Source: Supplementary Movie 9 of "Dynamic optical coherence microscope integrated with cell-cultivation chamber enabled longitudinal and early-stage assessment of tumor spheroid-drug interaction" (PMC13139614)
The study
The authors put a small culture chamber (37 °C, 5% CO2) under a label-free dynamic optical coherence tomography microscope and follow human breast cancer (MCF-7) spheroids with or without anti-cancer drugs (doxorubicin, tamoxifen, paclitaxel).

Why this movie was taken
It shows a non-treated spheroid, the control for the paclitaxel series. Spheroids were grown for five days from 1000 cells, then moved to a flat-bottom well. Both panels are cut-away 3D renderings of the same spheroid, digitally re-centred at each time. Left: LIV, how much the signal fluctuates over time. Right: OCDS, how fast the signal decorrelates, sensitive to a certain range of scatterer speeds inside cells. Green is high, red is low; there is no dye. The static well-plate surface touching the spheroid gives low LIV. Volumes were taken every 4 h; the printed clock runs from 0 to 100 h. Lateral imaging field 1 × 1 mm; no scale bar.

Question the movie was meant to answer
Without drug, do the spheroid's size, shape and the pattern of the two signals change over time, and where?

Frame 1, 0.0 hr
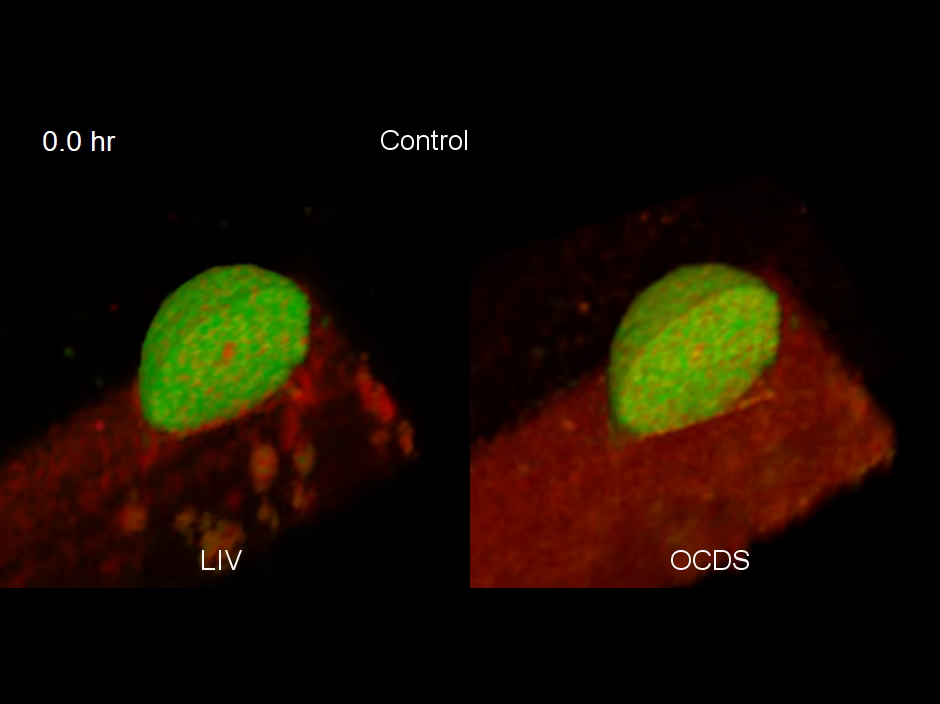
An MCF-7 spheroid is a compact ball of luminal breast cancer cells held together largely by E-cadherin junctions. It has no blood vessels, so oxygen and glucose diffuse in from the medium while waste diffuses out. In other spheroids of sufficient size, this leaves proliferating cells outside, quieter cells deeper, and sometimes a hypoxic or necrotic core. No dye is used: the contrast comes from organelles, vesicles and other scatterers moved by motors, cytoskeletal activity and diffusion. LIV reports how strongly that motion modulates the signal, and OCDS reports motion in a certain speed range, so neither measures viability directly. With no drug, the experiment asks how growth, diffusion limits and contact with the plate alone reshape this activity over 100 h.

At 0 h the spheroid is active almost throughout. It is smooth and compact, and LIV is high from its surface to deep in the cut face, broken by fine low-LIV grains and one small low patch near the centre. OCDS is also fairly high but more mottled, with a matching central spot. That patch may be a few less active or dying cells, an early sign of diffusion limitation, but there is no broad inactive core. The low-LIV layer beneath the spheroid is the static plate, not dead tissue.

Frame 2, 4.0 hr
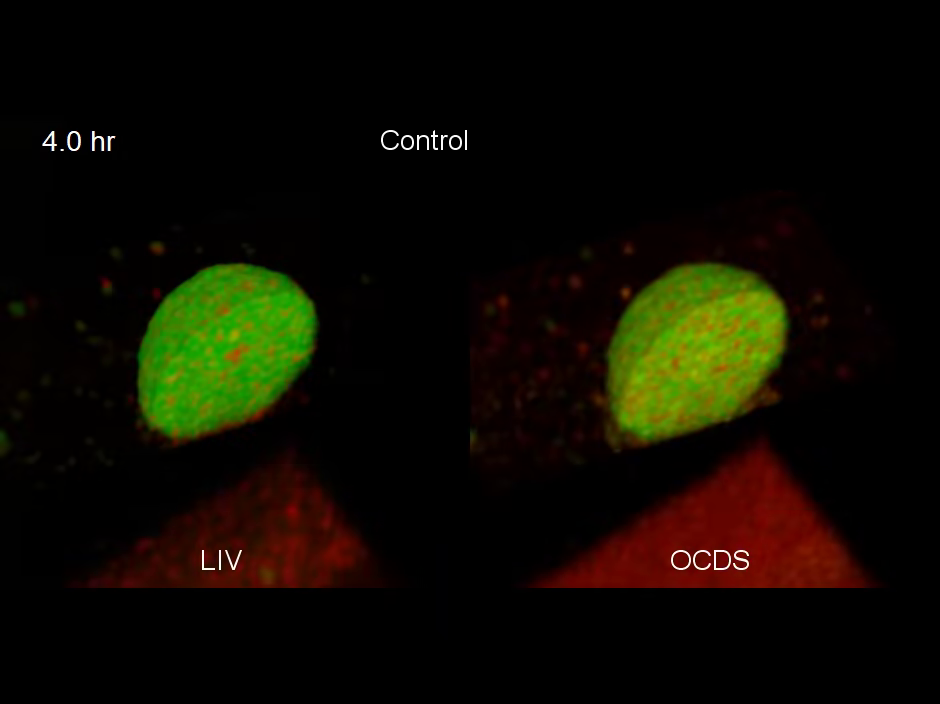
The untreated spheroid stays compact and active over the first 4 h, with little change in its outline. It looks marginally wider, which could be early growth, slight settling or re-centring; MCF-7 cells typically take a day or more to double, so little growth is expected yet.

LIV remains high from surface to interior, and the small low patch near the centre is still there, which favours a real local group of quieter cells over momentary noise. OCDS has shifted modestly toward intermediate values on the cut face, with more scattered low grains, and its central spot no longer stands out. Intracellular motion may therefore be moving out of the OCDS speed range while still modulating the signal strongly, perhaps as cells adjust after transfer, but one interval cannot establish a trend.

Small low-OCDS flanges at the basal margin could be cells contacting the plate, or plate signal. The displaced layer below does not by itself show detachment.

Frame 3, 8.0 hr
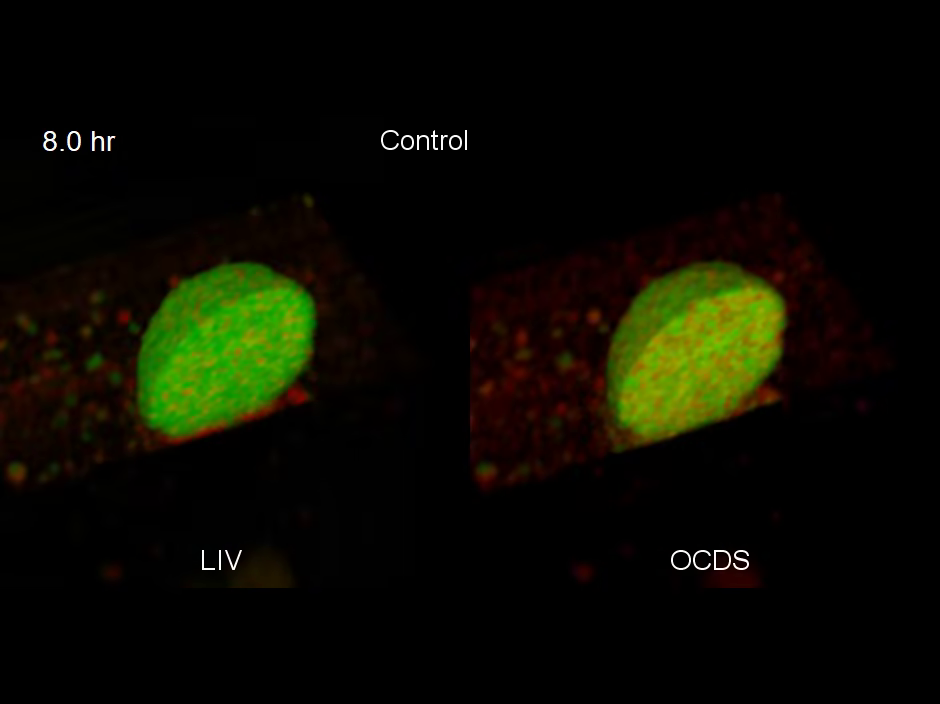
The spheroid remains compact and active, and its main change is a clearer contact zone with the plate. Its overall outline is almost unchanged, but its base now ends in wider low-OCDS feet on both sides, with a low-LIV strip beneath. Outer cells may be starting to attach through integrins and spread. However, static plate signal also lowers LIV here, so spreading is not yet established.

Inside, LIV stays high but slightly more speckled, and the central low patch is no longer distinct. That weakens my reading of it as a lasting group of quieter cells; either its activity recovered or re-centring moved the cut past it. OCDS again shifts modestly toward intermediate values across the whole cut face, extending the change seen at 4 h. Because no core-to-rim gradient appears, a spheroid-wide adjustment in intracellular motion, probably after transfer, fits better than oxygen shortage at the centre.

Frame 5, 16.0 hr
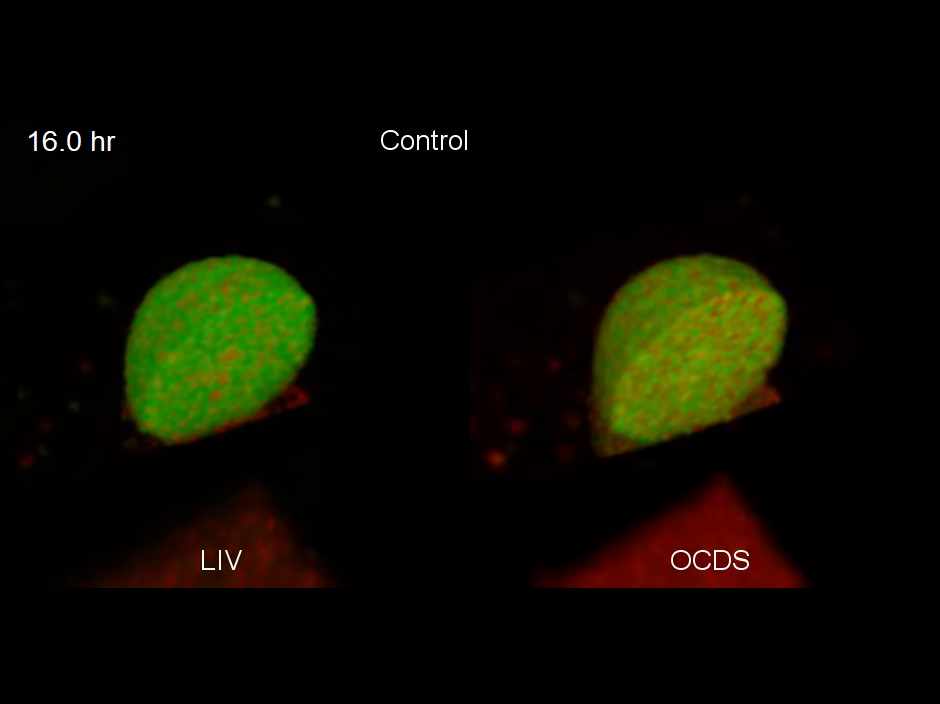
The untreated spheroid now looks slightly larger, while its interior begins to show a weak regional difference in activity. The outline has widened by several percent and also grown a little taller through 12 and 16 h. Growth in both directions favours cell division and enlargement over simple flattening, although re-centring could contribute.

Low-LIV grains cluster near the middle at 12 h and remain there, more loosely, at 16 h, so I dismissed the central patch too readily at 8 h. Quieter cells probably do lie near the centre, where oxygen and glucose are scarcest, but high-LIV tissue surrounds and interrupts them, so this is not a necrotic core. OCDS stays intermediate and mottled across the cut face without a matching centre, suggesting that the local change affects fluctuation strength more than motion in its speed range.

The basal feet persist without steady widening, consistent with plate contact but not showing progressive spreading.

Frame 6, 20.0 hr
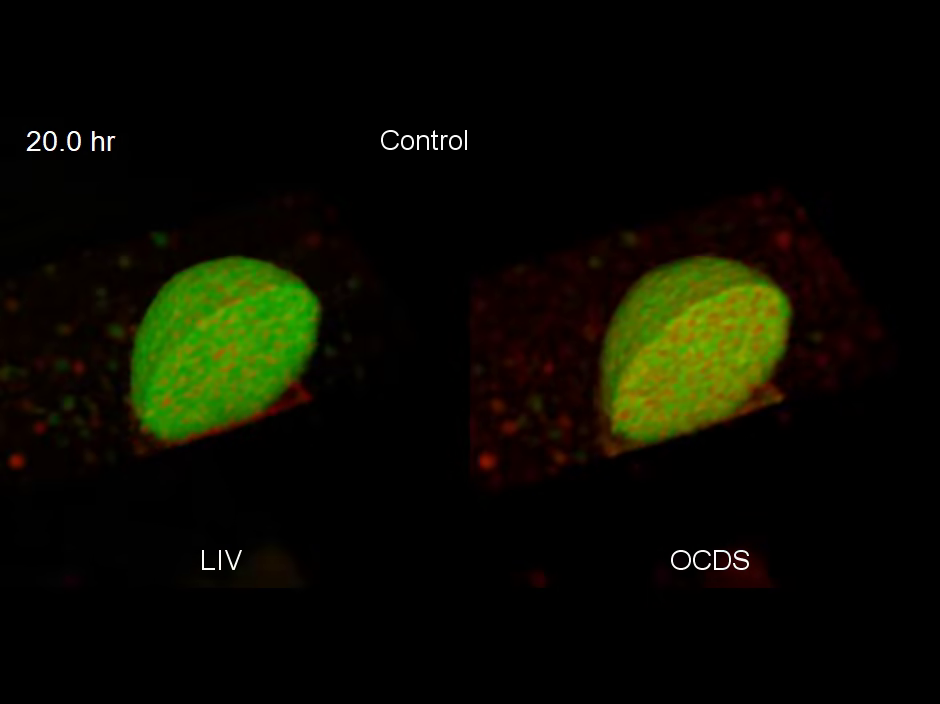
The untreated spheroid holds its size and stays active over this interval, so the slight enlargement seen by 16 h has not continued measurably. Division could be proceeding slowly or be offset by tighter packing or cell loss, but 4 h is short against a doubling time of a day or more.

LIV remains high through the cut face. The central cluster of low grains is looser than at 16 h, yet the middle still has slightly lower LIV than the outer cut face. The quieter cells near the centre therefore fluctuate in how strongly they show, as a mild shortage of oxygen or nutrients, or a slightly different cut, could produce. OCDS on the cut face drifts a little further toward low values, in scattered grains that lie mostly toward the outer part and not at the centre. Intracellular motion is probably still changing speed, and without any dead-looking core.

The basal feet have not widened and one is narrower, arguing against steady spreading. Specks around the spheroid appear together with the surrounding plane, so they do not establish cell shedding.

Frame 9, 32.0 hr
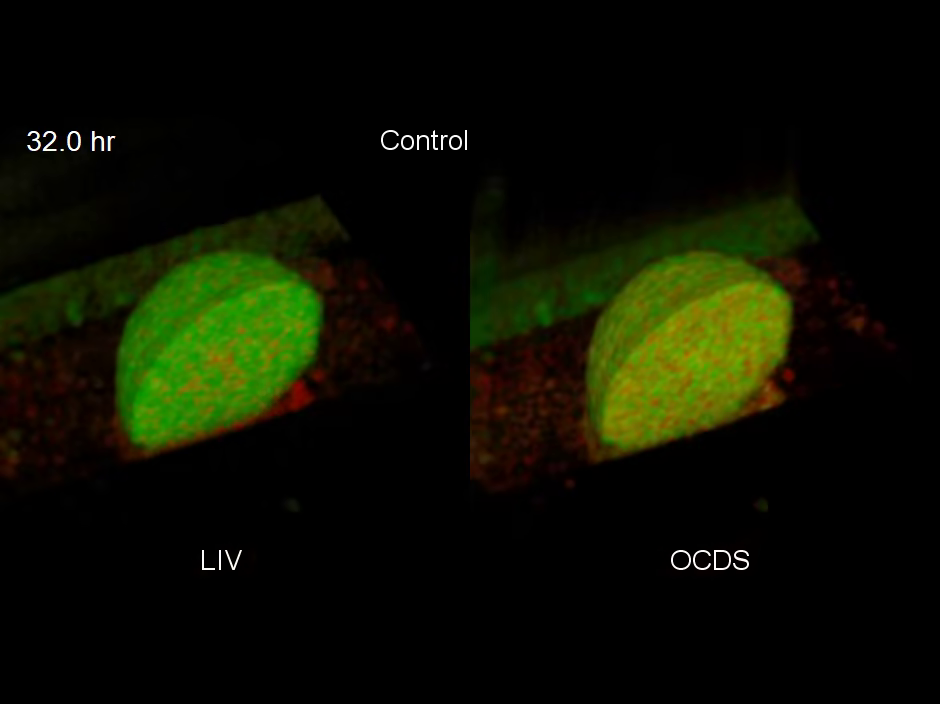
The untreated spheroid is now growing steadily, so the pause I noted at 20 h was brief or too small to resolve. It widens at each time point to about 8% beyond its 20 h width, and is about 7 to 9% taller. Growth in both directions argues against flattening and fits division and cell enlargement. If the unseen depth grew similarly, volume rose by roughly a quarter, plausible for MCF-7 cells that double in a day or more.

Low-LIV grains lie preferentially in the middle at 24, 28 and 32 h, as they did more weakly at 20 h, so a quieter central region is now a repeated feature and not a chance of one section. Growth lengthens the diffusion path, which probably leaves some inner cells short of oxygen or nutrients, but active tissue still surrounds them. OCDS stays intermediate and mottled without a matching core.

The basal low-LIV patch varies rather than spreading outward. The straight-edged band behind is probably not a cell sheet.

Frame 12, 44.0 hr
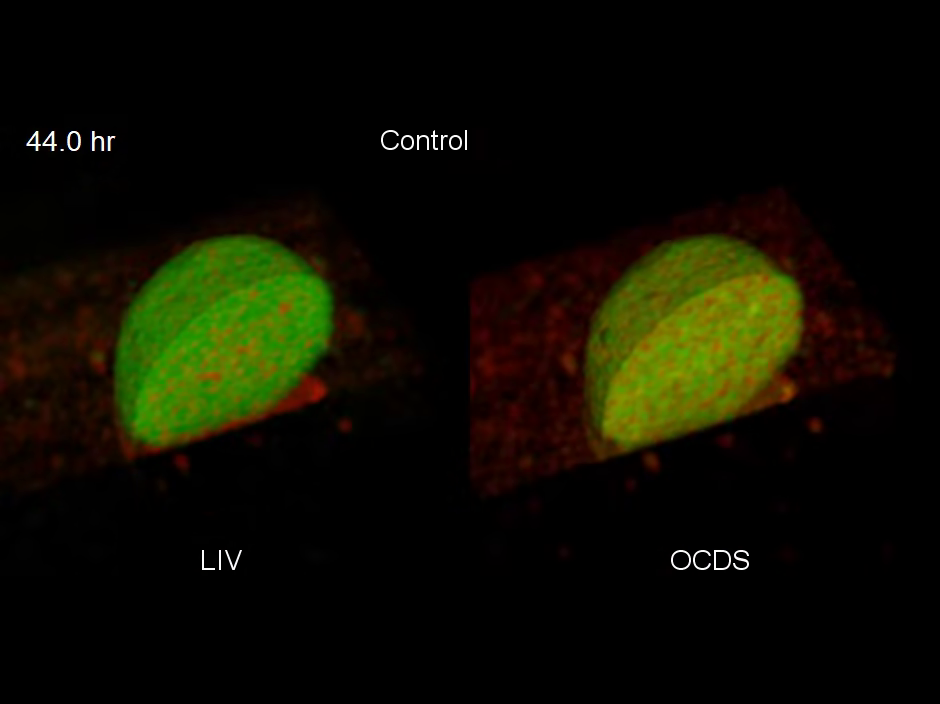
The untreated spheroid keeps growing as a compact ball, adding about 6% in width and some 4 to 5% in height since 32 h. Widening runs through 40 h and then nearly stops by 44 h, while height creeps up gradually; the higher crown at 36 h comes from the whole spheroid being re-centred upward, base included. Continuing division and cell enlargement fit best.

The cells are also becoming more regionally distinct. Low-LIV grains are sparse at 36 h, then gather through the middle by 40 h and form small denser patches at 44 h, leaving a more uniformly high-LIV rim. This strengthens the diffusion-limit idea, although active tissue still lies between the quieter patches. OCDS does not repeat that pattern: the outer surface drifts toward lower values than at 32 h and the cut face stays mottled, with no low centre. Surface cells are therefore not gaining motion in the OCDS speed range; their motion, like that inside, is probably shifting slowly out of it.

The basal low-LIV wedge persists without clear outward spreading.

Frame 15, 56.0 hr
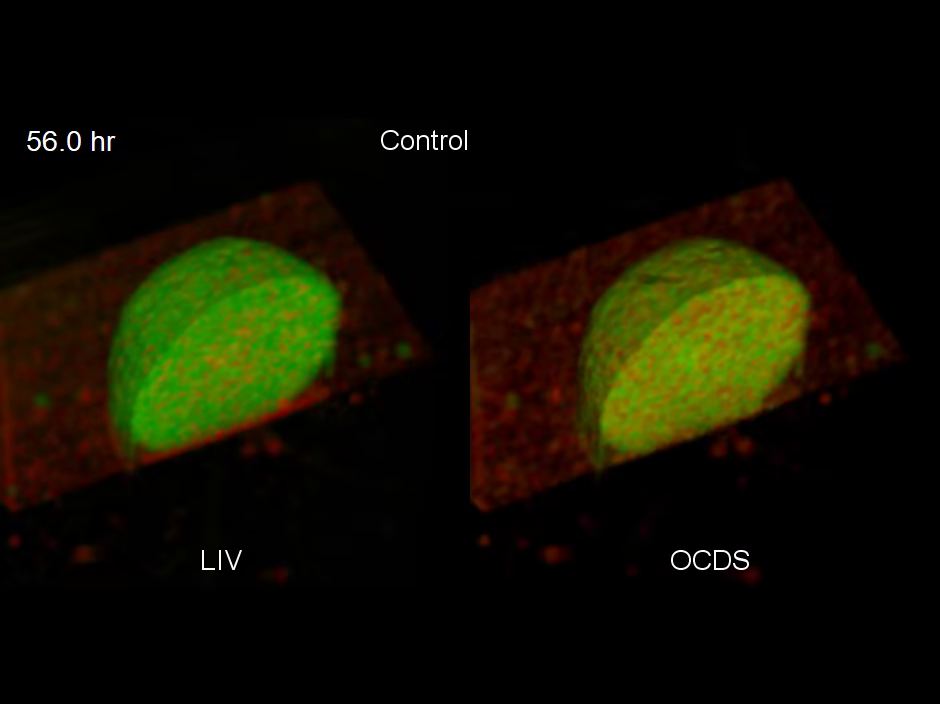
The untreated spheroid has begun to broaden more than it rises, a change from its earlier growth in both directions. Its width holds to 48 h, jumps by 52 h and ends about 6% above 44 h, while height gains only a few percent. Division probably continues, but settling or outer-cell adhesion to the plate may be redirecting the added volume sideways. The basal low-LIV wedge shrinks to a thin strip by 52 h as the sides meet the plate more steeply, fitting broader contact; the plate view changes too, so re-centring could contribute. Thin skirts at the margins by 56 h could be spreading cells or signal tails beneath the spheroid.

The quieter centre persists. Low-LIV grains are finer and more spread than the dense patches of 44 h, but at 48, 52 and 56 h LIV is still lower in the middle than in the outer cut face, as expected where oxygen and nutrients are scarcest. OCDS shows no lasting low centre: it is mottled throughout, with the middle at least as high as the outer part at 52 h, which argues against a dead core.

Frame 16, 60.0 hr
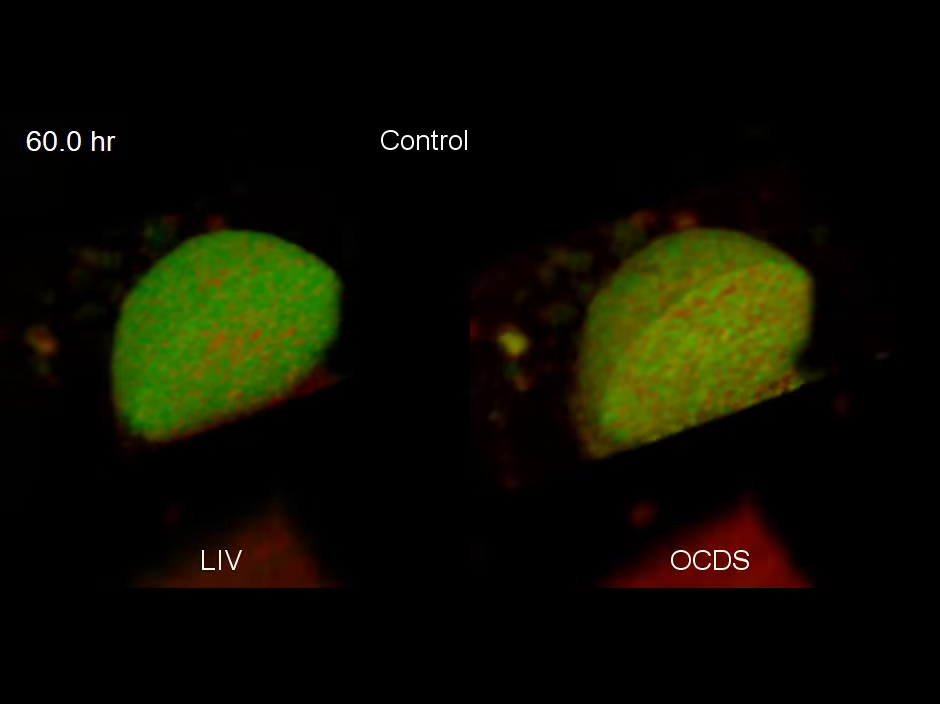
The untreated spheroid remains a compact, active cell mass over this 4 h, with no measurable gain in width or height. Division may continue below what this interval can resolve.

Quieter cells again gather near the middle: low-LIV grains form a loose cluster with a few small denser patches, while the rim is more uniformly active. This continues the central bias of the preceding time points and fits limited oxygen or nutrient supply, although the rendered depth has changed and the LIV cut edge is no longer distinct, so a different section could sharpen it. OCDS shows no matching inactive core, only a fine mottle whose centre is no lower than its surroundings.

The thin marginal skirts have largely gone, so my suggestion that they were spreading cells now looks weak. The displaced plate signal does not show detachment. Bodies beside the spheroid could be loose cells or debris, but shedding was not seen.

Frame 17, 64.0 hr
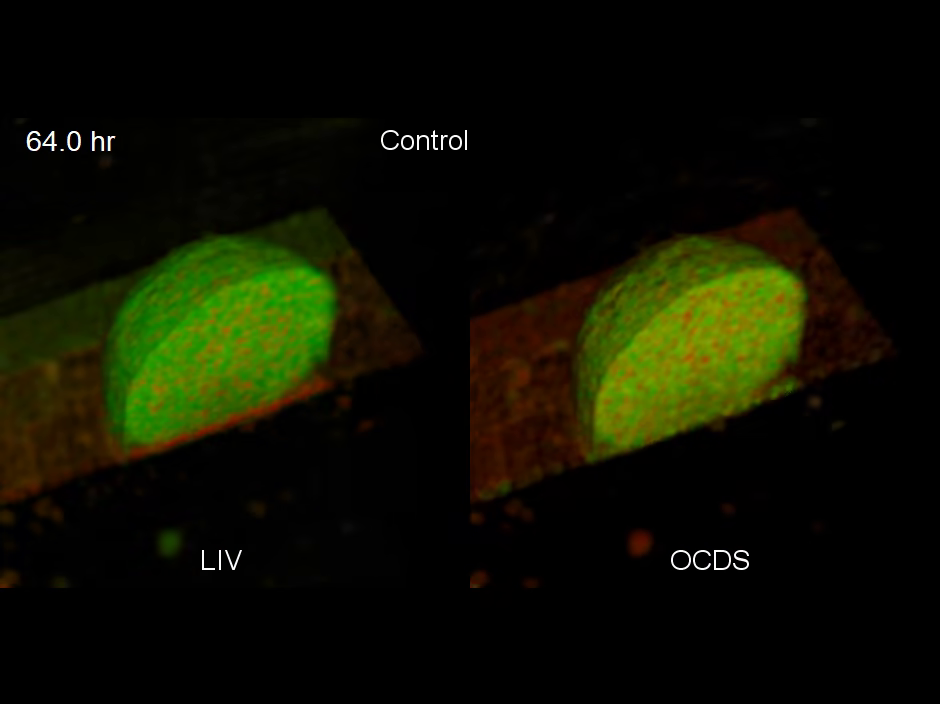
The untreated spheroid keeps its size and compact shape over this interval, so its cells still hold together, and any growth since 60 h is too small to separate from the changed view. The plate again meets the spheroid's base, with a thin low-LIV strip along the contact, so it probably remains settled there; no spreading sheet of cells is visible.

Inside, LIV stays high, with low grains scattered through the middle and upper cut face rather than gathered in the looser central cluster of 60 h. The outermost rim and lower margin remain more uniformly active. Quieter cells or subcellular regions probably do lie inward of a well-supplied rim, but their changing arrangement argues against a fixed hypoxic core.

OCDS rises modestly on the outer surface and across much of the cut face, among scattered low grains. Intracellular motion may be shifting back into its speed range, though the rendering also changed and 4 h cannot establish a trend.

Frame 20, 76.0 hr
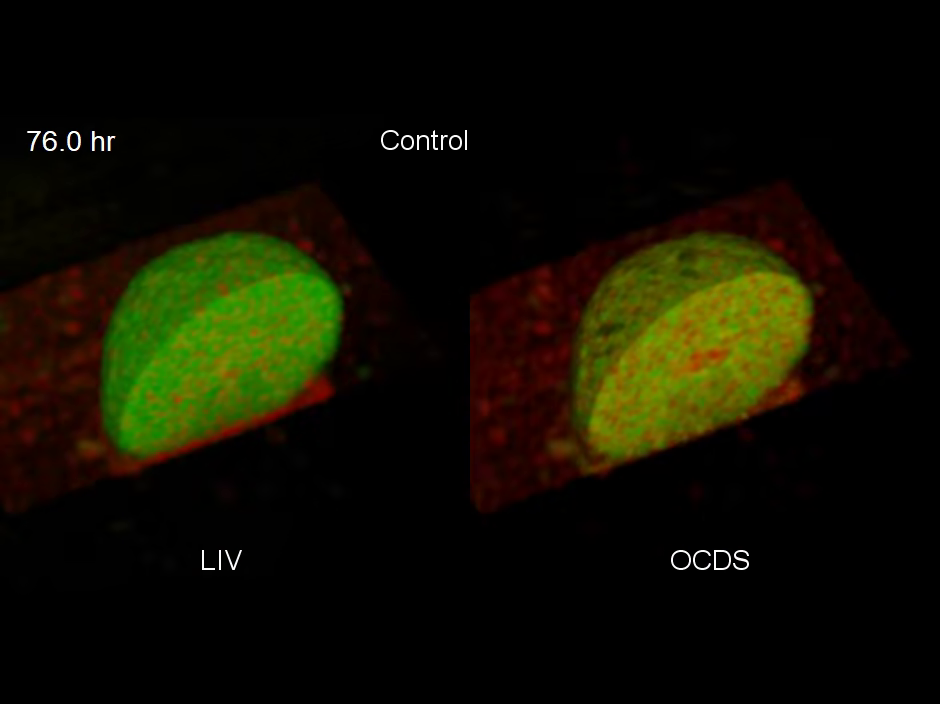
The untreated spheroid is probably developing a small central group of cells whose internal motion differs from the rest. A compact low-OCDS spot appears near the middle of the cut face by 72 h and becomes a larger, elongated patch by 76 h, the clearest central OCDS difference since 0 h. It arises while low-OCDS grains become more common across the whole cut face, reversing the rise of 64 h, so the centre is the extreme of a wider change.

LIV at the centre shows scattered low grains, only slightly more than elsewhere, so scatterers there still fluctuate. Their motion has left the OCDS speed range, and with fluctuation this strong it may have become faster as readily as slower. In related MCF-7 spheroids, low-OCDS cores held motion too fast for this measure, which was attributed to necrosis under oxygen and nutrient shortage [PMC10505213]. Early cell death is therefore a serious possibility, beside altered organelle transport or a shifted cut.

The spheroid also widens by 3 to 5%, mostly by 72 h, and its height rises by a similar amount, mostly after 68 h, so continued division fits better than flattening. A low-LIV wedge returns beneath one margin without spreading outward. Dim surface patches in OCDS at 76 h may reflect weak scattering rather than injured cells.

